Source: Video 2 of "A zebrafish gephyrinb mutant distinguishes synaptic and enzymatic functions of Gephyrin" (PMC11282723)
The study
Gephyrin is a protein linked both to clustering glycine receptors at inhibitory synapses and to making the molybdenum cofactor. Zebrafish have two copies of the gene, gephyrina and gephyrinb. The authors used CRISPR/Cas9 to make a gephyrinb allele, vo84 (5-bp deletion in exon 7, predicted frameshift and premature stop), and examined the synapses, cells and behaviour of the fish.

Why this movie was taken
It is part of the test of early motor behaviour. It shows one homozygous gphnb vo84/vo84 embryo at 1 day post-fertilization; a separate movie shows a wild-type one. Embryos from a heterozygous in-cross were placed singly under a microscope, recorded for 1 min at 40 Hz, and genotyped afterwards. Single greyscale panel with no fluorescent marker; the methods say brightfield, although the embryo appears bright on a dark background. The printed clock runs from 0 to 2500 ms over 101 frames (about 25 ms per frame), so this is an excerpt. No scale bar is seen.

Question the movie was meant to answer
What spontaneous movements, if any, does the mutant embryo make, in which directions, and with what timing?

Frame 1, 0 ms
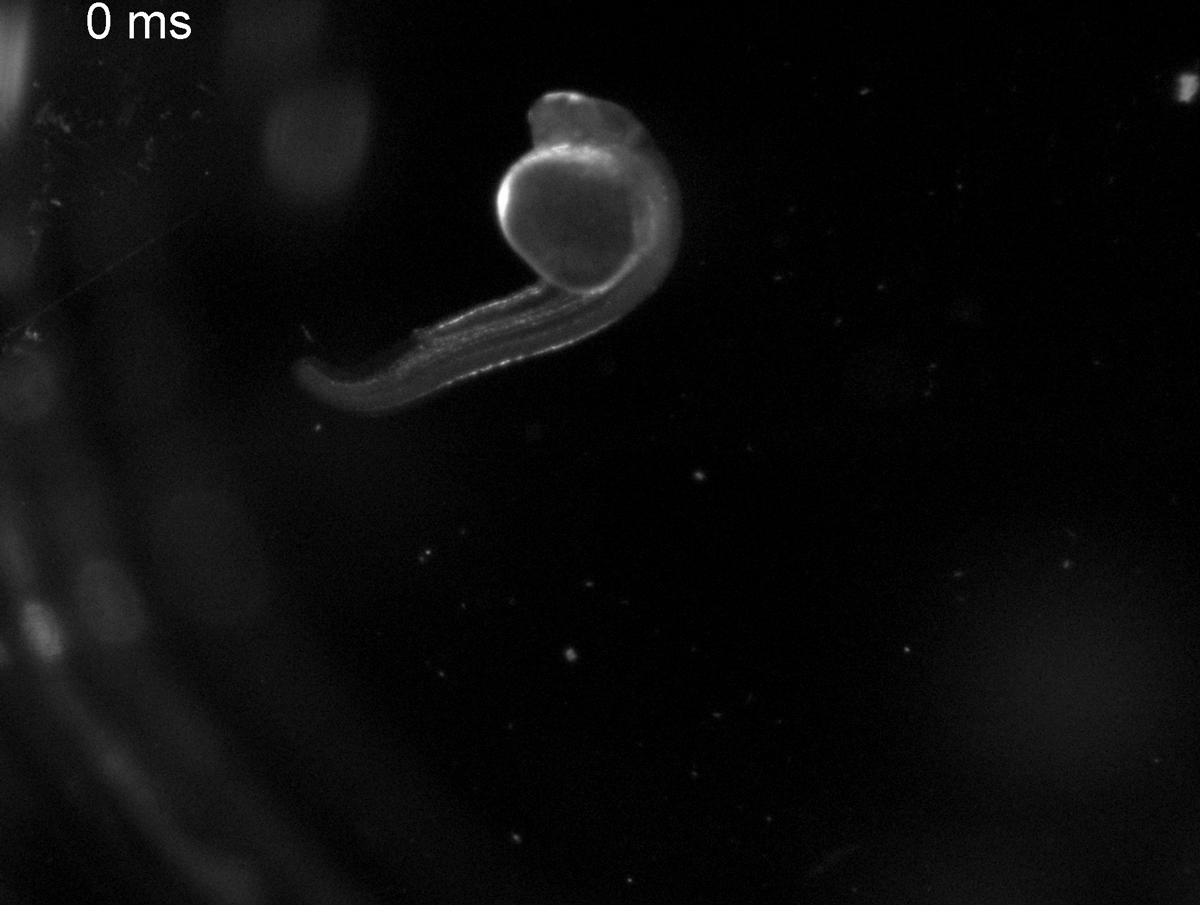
A one-day-old zebrafish embryo lies on its side, with its head and trunk wrapped around the yolk ball and its tail free. No chorion encloses it, so the tail has room to swing. Its motor system is a young spinal cord whose motor neurons drive the segmented muscle along each flank.

In other work on wild-type embryos, spontaneous coiling at about this age comes from pacemaker neurons of the rostral spinal cord that drive motor neurons of one side, largely through gap junctions [PMC8492062]. Neurons crossing the midline release glycine onto the opposite side, but blocking glycine does not stop the coils; near 24 h it instead lets one coil run on into three or four [PMC8492062, PMC4179717]. The accordion-like contraction of both flanks in fish with faulty glycine receptors is described for responses to touch [PMC4925712]. Gephyrin helps hold these receptors at synapses, so a sign of weak inhibition in this gephyrinb mutant could be a run of extra coils, or possibly a two-sided contraction. Gephyrina might compensate.

At 0 ms the embryo is probably at rest between coils: the trunk and tail are extended and sharply outlined, without the blur expected of a fast contraction. The tail tip bends gently toward the belly, probably as resting posture. The body shows no obvious shortening or gross malformation. One frame cannot prove stillness, and because the fish is seen from the side, a sideways coil would carry the tail partly out of the image plane.

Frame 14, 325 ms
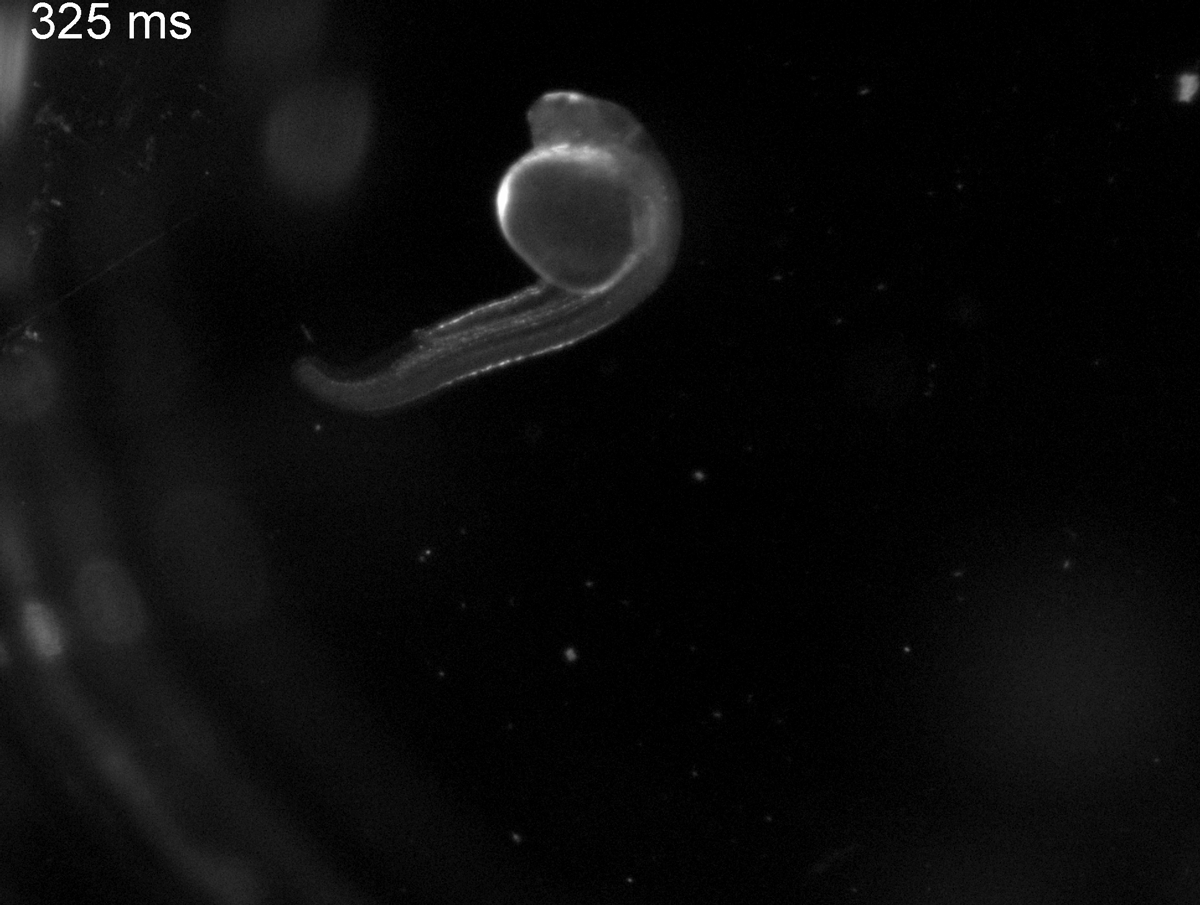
The embryo stays at rest for these 325 ms: trunk, tail and bent tail tip hold the same position throughout, with no twitch, coil or shortening. This supports the earlier reading that it was between coils at 0 ms. The unchanging tail-tip bend also fits resting posture better than a contraction under way, since a coil would be expected to move the tail visibly within this time.

The motor neurons are therefore probably not driving the trunk muscle strongly enough to bend the body, although activity too weak to move it would go unseen here. The pause says little about losing gephyrinb. In other work, wild-type embryos at about one day coil well under once per second, with quiet gaps lasting seconds. What the rest does show is that this mutant is not in continuous spasm, and it gives a still baseline for judging the direction and timing of any later movement.

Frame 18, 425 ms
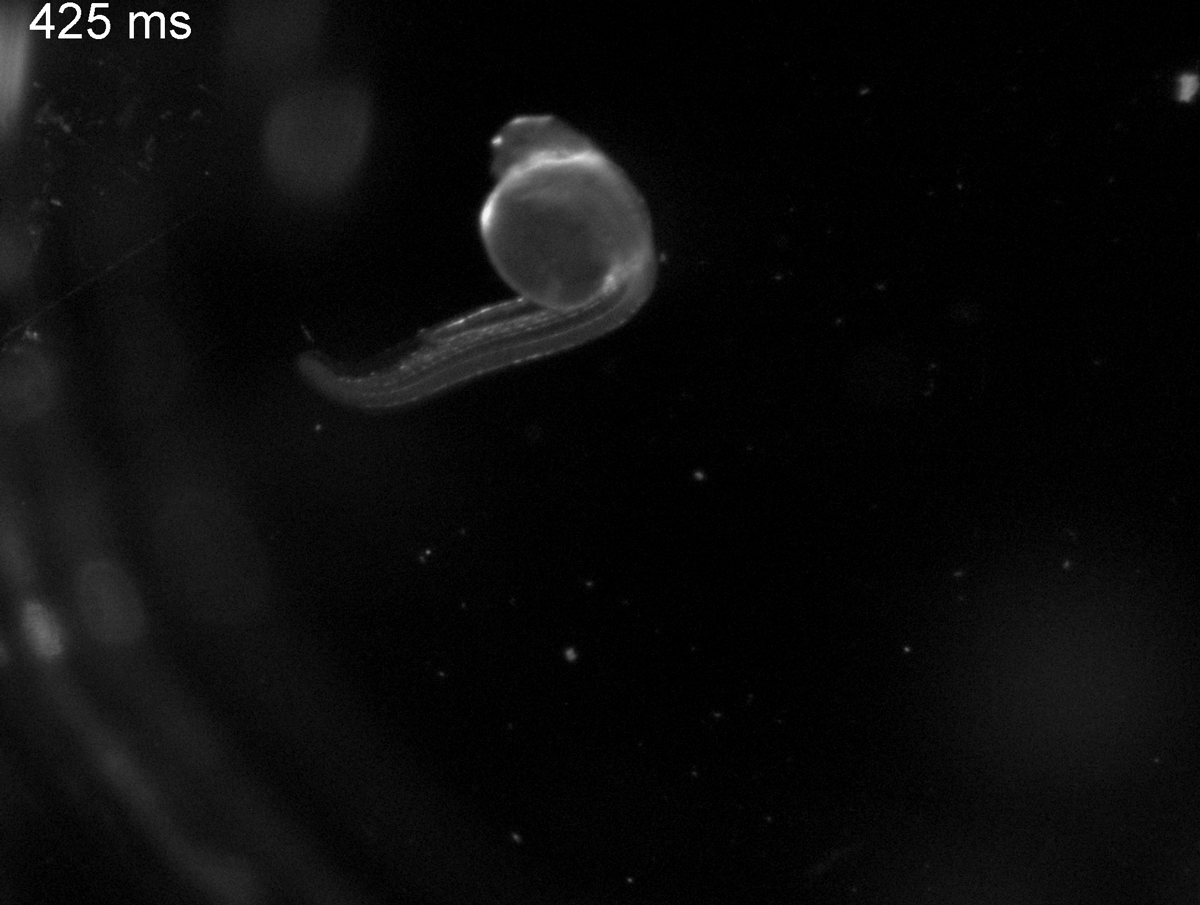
The embryo ends its rest and begins a movement, probably the onset of a spontaneous coil. The first slight shift comes at about 350 ms and the displacement then accelerates to 425 ms, as expected if spinal motor neurons have begun a burst and muscle tension is building. The head and yolk swing toward the tail and roll, so that the trunk beside the yolk turns partly out of view. The tail tip hardly moves, so the action is concentrated in the front of the body. This fits what is known of coils, in which pacemaker neurons of the rostral spinal cord fire before the other neurons of their side [PMC8492062].

The embryo's head-to-tail span is now shorter, but this does not yet separate two outcomes. A one-sided bend out of the image plane, with the body rolling, would foreshorten it; contraction of both flanks, as seen when fish lacking working glycine receptors are touched, would truly shorten it. The clear rolling makes a one-sided bend more likely, and the tail's course should help decide.

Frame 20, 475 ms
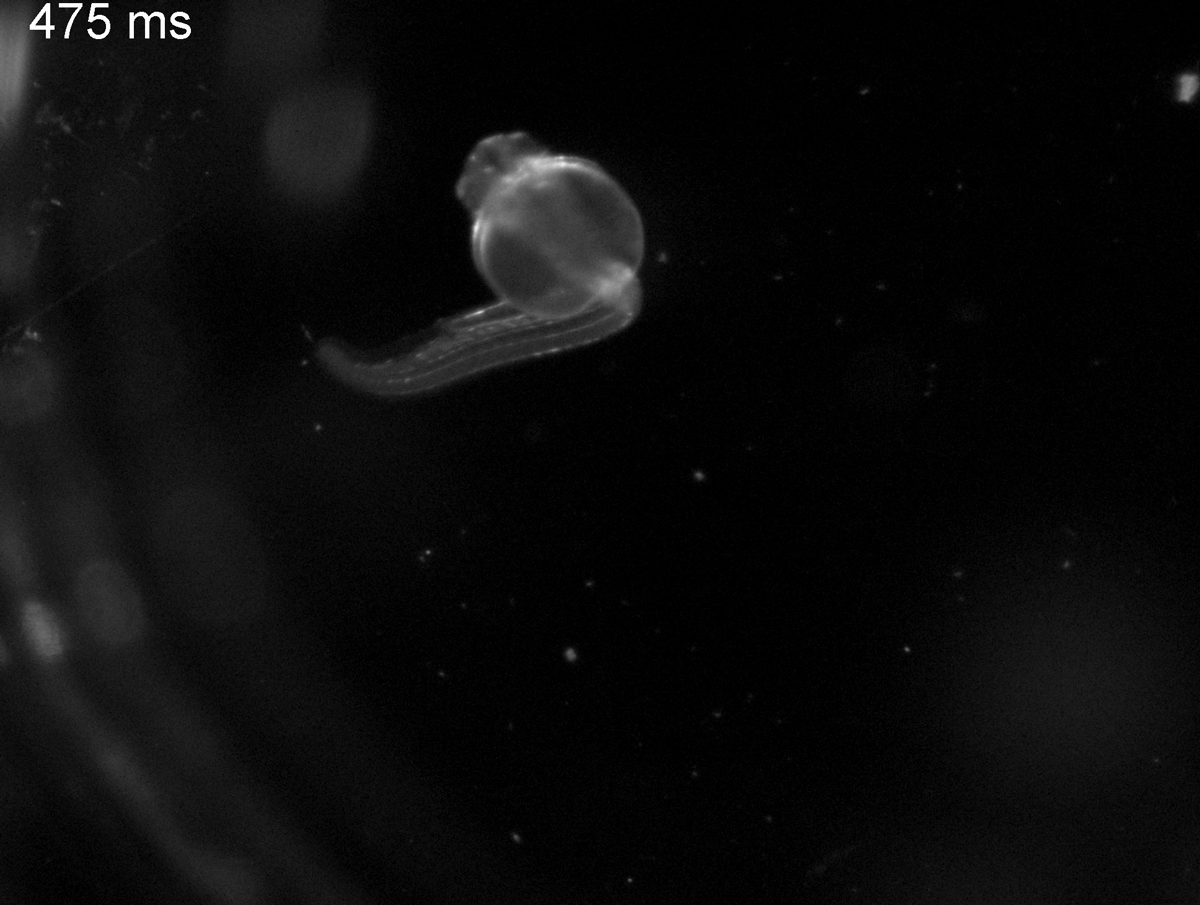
The coil is building, and its bend is concentrated where the trunk leaves the yolk. Over these 50 ms the head and yolk keep rolling, so a broad, hazy band, probably the trunk, now crosses the yolk instead of running along its edge. The tail is still seen from the side, so the front of the body has turned relative to the back, leaving a tight bend between them. The tail tip has begun to shift toward the head, as expected if the contraction is reaching further back, although the turning front could simply be pulling it along.

This favours a one-sided contraction. In other work, zebrafish with blocked glycine receptors shorten on both flanks when touched and the notochord can buckle [PMC7438329]; here the lengthwise lines of the tail stay smooth. That does not show that inhibition across the midline is intact, because one-sided spontaneous coils are driven through gap junctions and persist when glycine is blocked [PMC8492062]. This view does not yet show which flank contracts.

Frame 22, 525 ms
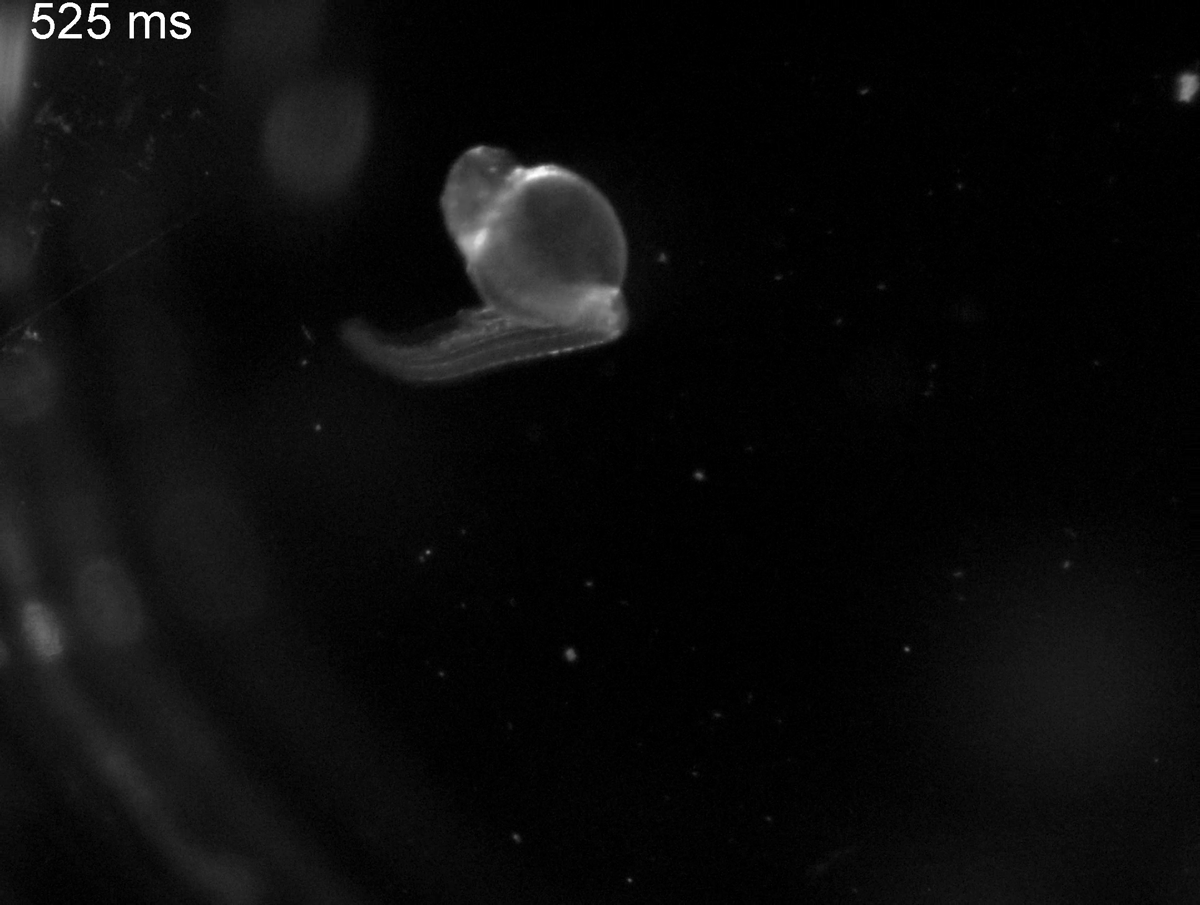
The coil is still deepening and now visibly involves the tail. The tail tip, nearly still at onset, moves toward the head in each successive frame, while the tail looks shorter and its end blurs as it probably tilts out of the focal plane. Active tension has probably reached the tail muscle segments. This fits the head-to-tail spread of motor drive known from other work, although the rolling front could still be pulling the tail passively.

The head and yolk keep turning, carrying the hazy trunk band across the yolk toward its tail-facing side, and the fold where the trunk leaves the yolk tightens. Continued turning about one fold fits a one-sided contraction better than equal shortening of both flanks, and the tail's lengthwise lines remain smooth. The tail's apparent shortening is therefore probably foreshortening. About 175 ms after the first shift, nothing has relaxed, so the motor burst is probably continuing; the contracting flank remains unidentified.

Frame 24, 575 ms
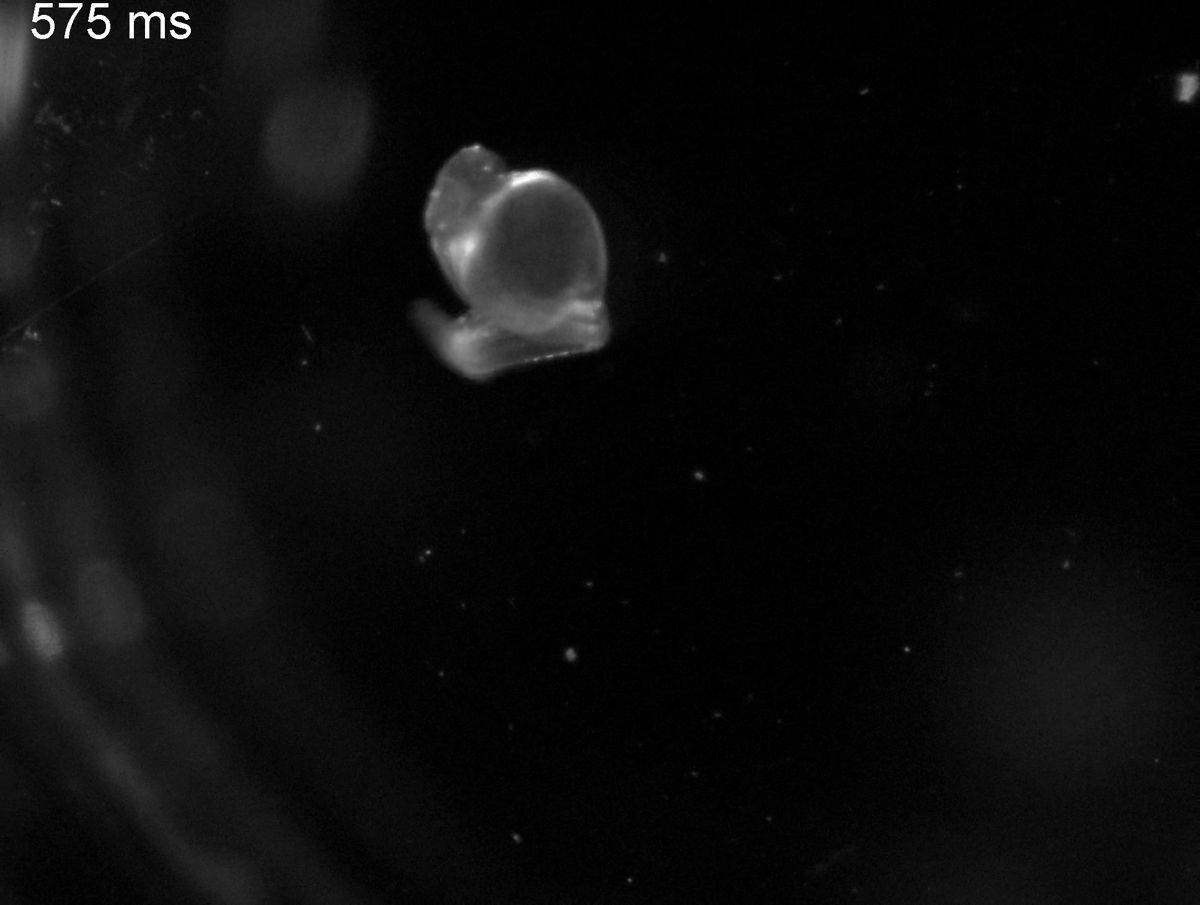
The coil has now spread into the tail, which bends on its own rather than being carried along by the front. The tip sweeps further toward the head and yolk, somewhat faster in the last 25 ms, and by 575 ms a second, sharp bend has formed partway along the tail. The fold behind the yolk shifts only slightly, and in the opposite direction, so it could hardly be pulling the tip this way; water drag alone should make a passive tip lag. Tail muscle is therefore probably contracting, which weakens the passive-pull alternative and supports a head-to-tail spread of motor drive.

The bend looks bright and the tip blurred, probably because the tail is turning toward or away from the viewer, where more tissue overlaps. Such a local curl suggests stronger tension on one flank; equal contraction of both should mainly shorten the body. The tail between the two bends stays straight and unbuckled. About 225 ms after onset, the mutant is still coiling, with no relaxation yet.

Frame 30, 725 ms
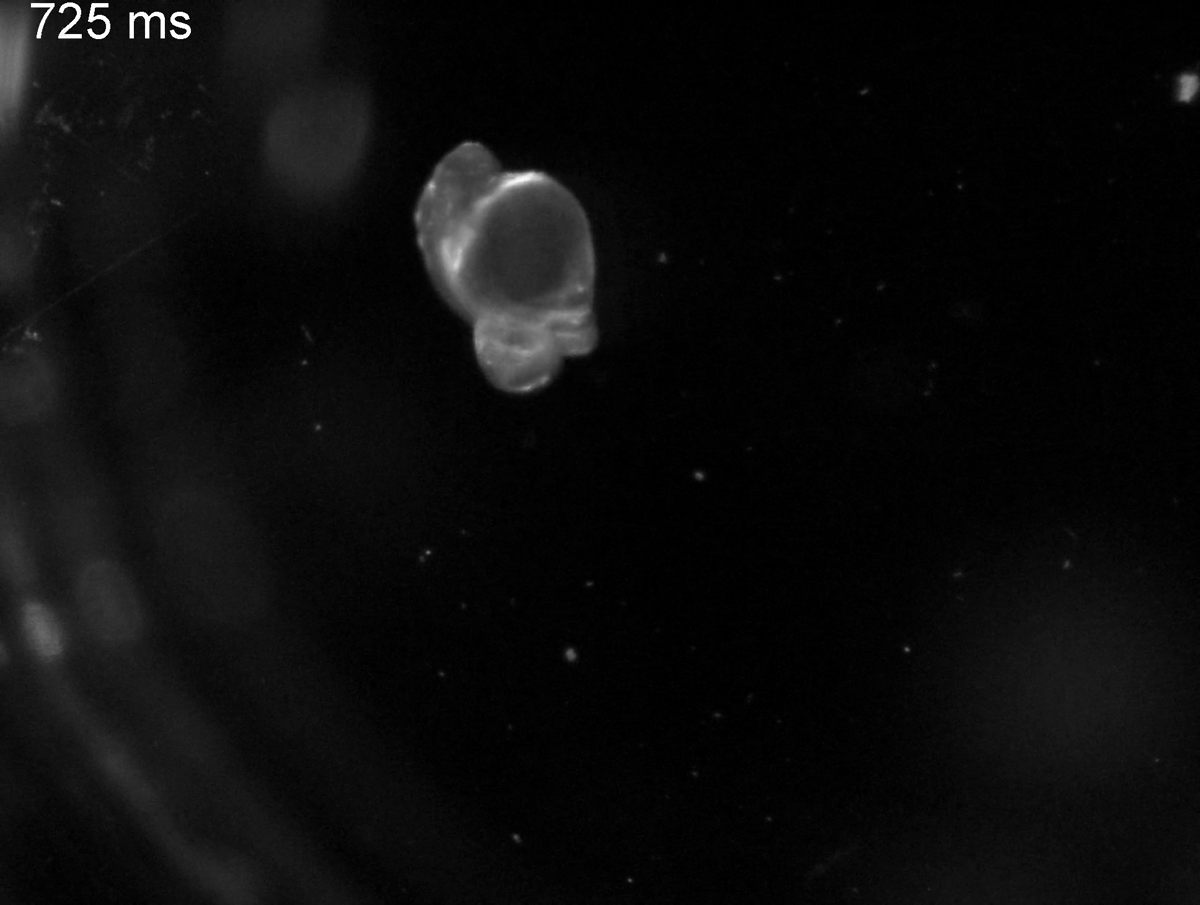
The coil is approaching its peak, and the tail now folds back over itself. The tip swings at its greatest speed around 550 to 600 ms, leaving its place beside the head; the tail end then spreads more slowly, as a rounded lobe, toward the fold behind the yolk. By 725 ms it covers much of the straight stretch of tail. The slowing probably means that muscle shortening is nearing its limit as tissue stiffness and contact with the body oppose it.

Such a full fold requires one flank to lengthen while the other shortens, which argues strongly against equal contraction of both sides. Which flank shortens is unclear. The lobe looks sharp and hides the bright edge of the tail, as if folded toward the viewer; but the trunk crossed the yolk as a soft band, as if seen through it, which would instead put the bend away from the viewer. The tissue is too translucent to settle this.

One-sided drive is therefore probably present in this mutant, though in other work such coils do not depend on glycine. About 375 ms after onset, no uncoiling has begun, so tension is probably still being held.

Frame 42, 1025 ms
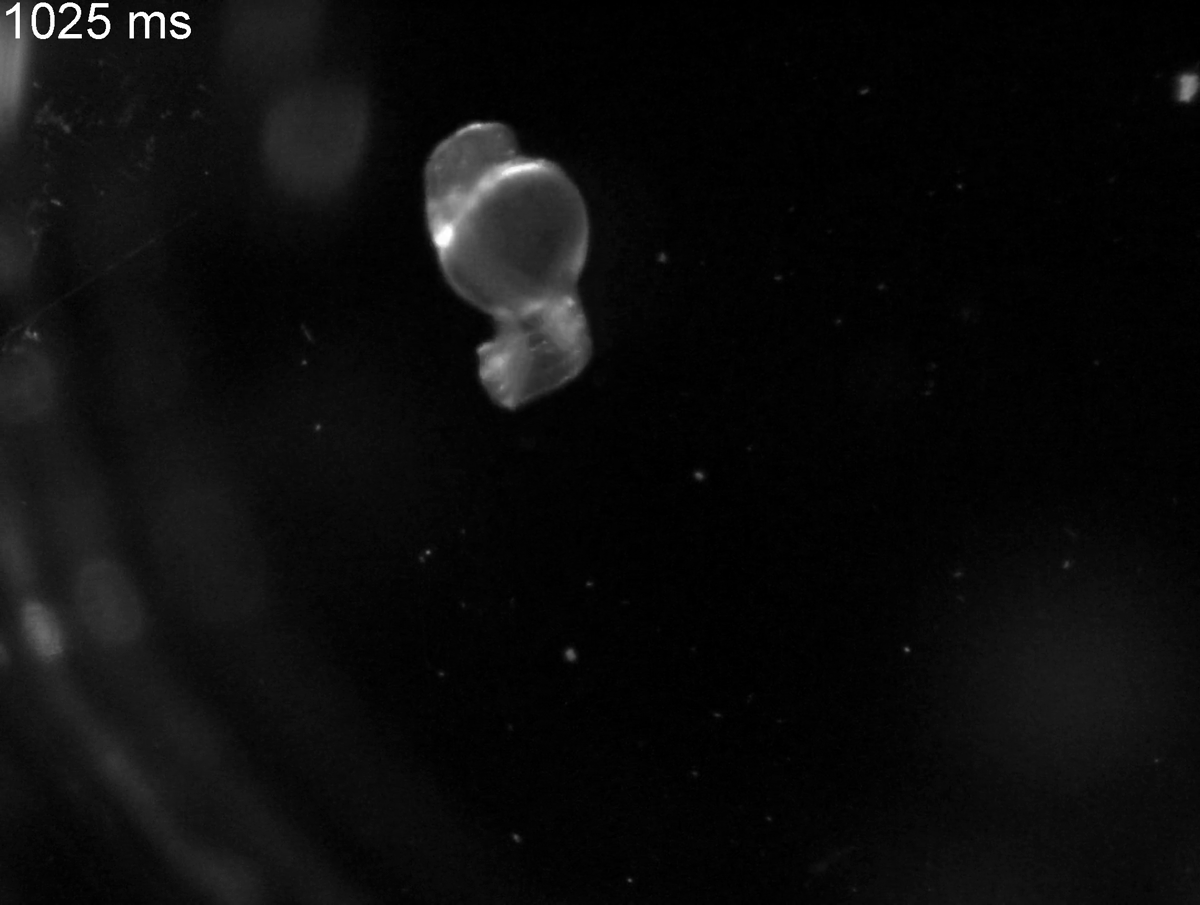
The embryo reaches full coil, holds it briefly, then begins to uncoil. Up to about 875 ms the folded tail creeps the last distance across to the bend behind the yolk. It then changes little until 925 ms, so muscle tension is probably balanced by body stiffness and tissue contact. Motor drive may already be fading in this hold, because muscle force outlasts the nerve signal.

Between 925 and 975 ms the head and yolk start to roll back, and the folded tail begins to change shape within the same 25 ms or so. By 1025 ms both move faster: the trunk band shifts from the margin of the yolk back onto it, and the fold loosens and starts to part from the yolk. Unlike the contraction, the release therefore shows no head-to-tail order at this frame rate. Probably the motor burst has ended, muscle calcium is being pumped back into stores along the whole body, and the stiff notochord is helping to straighten it. A pull from the opposite flank could also contribute; whether the body stops at rest or swings past it should help tell.

The coil took over half a second to reach its peak and is releasing without visible spasm.

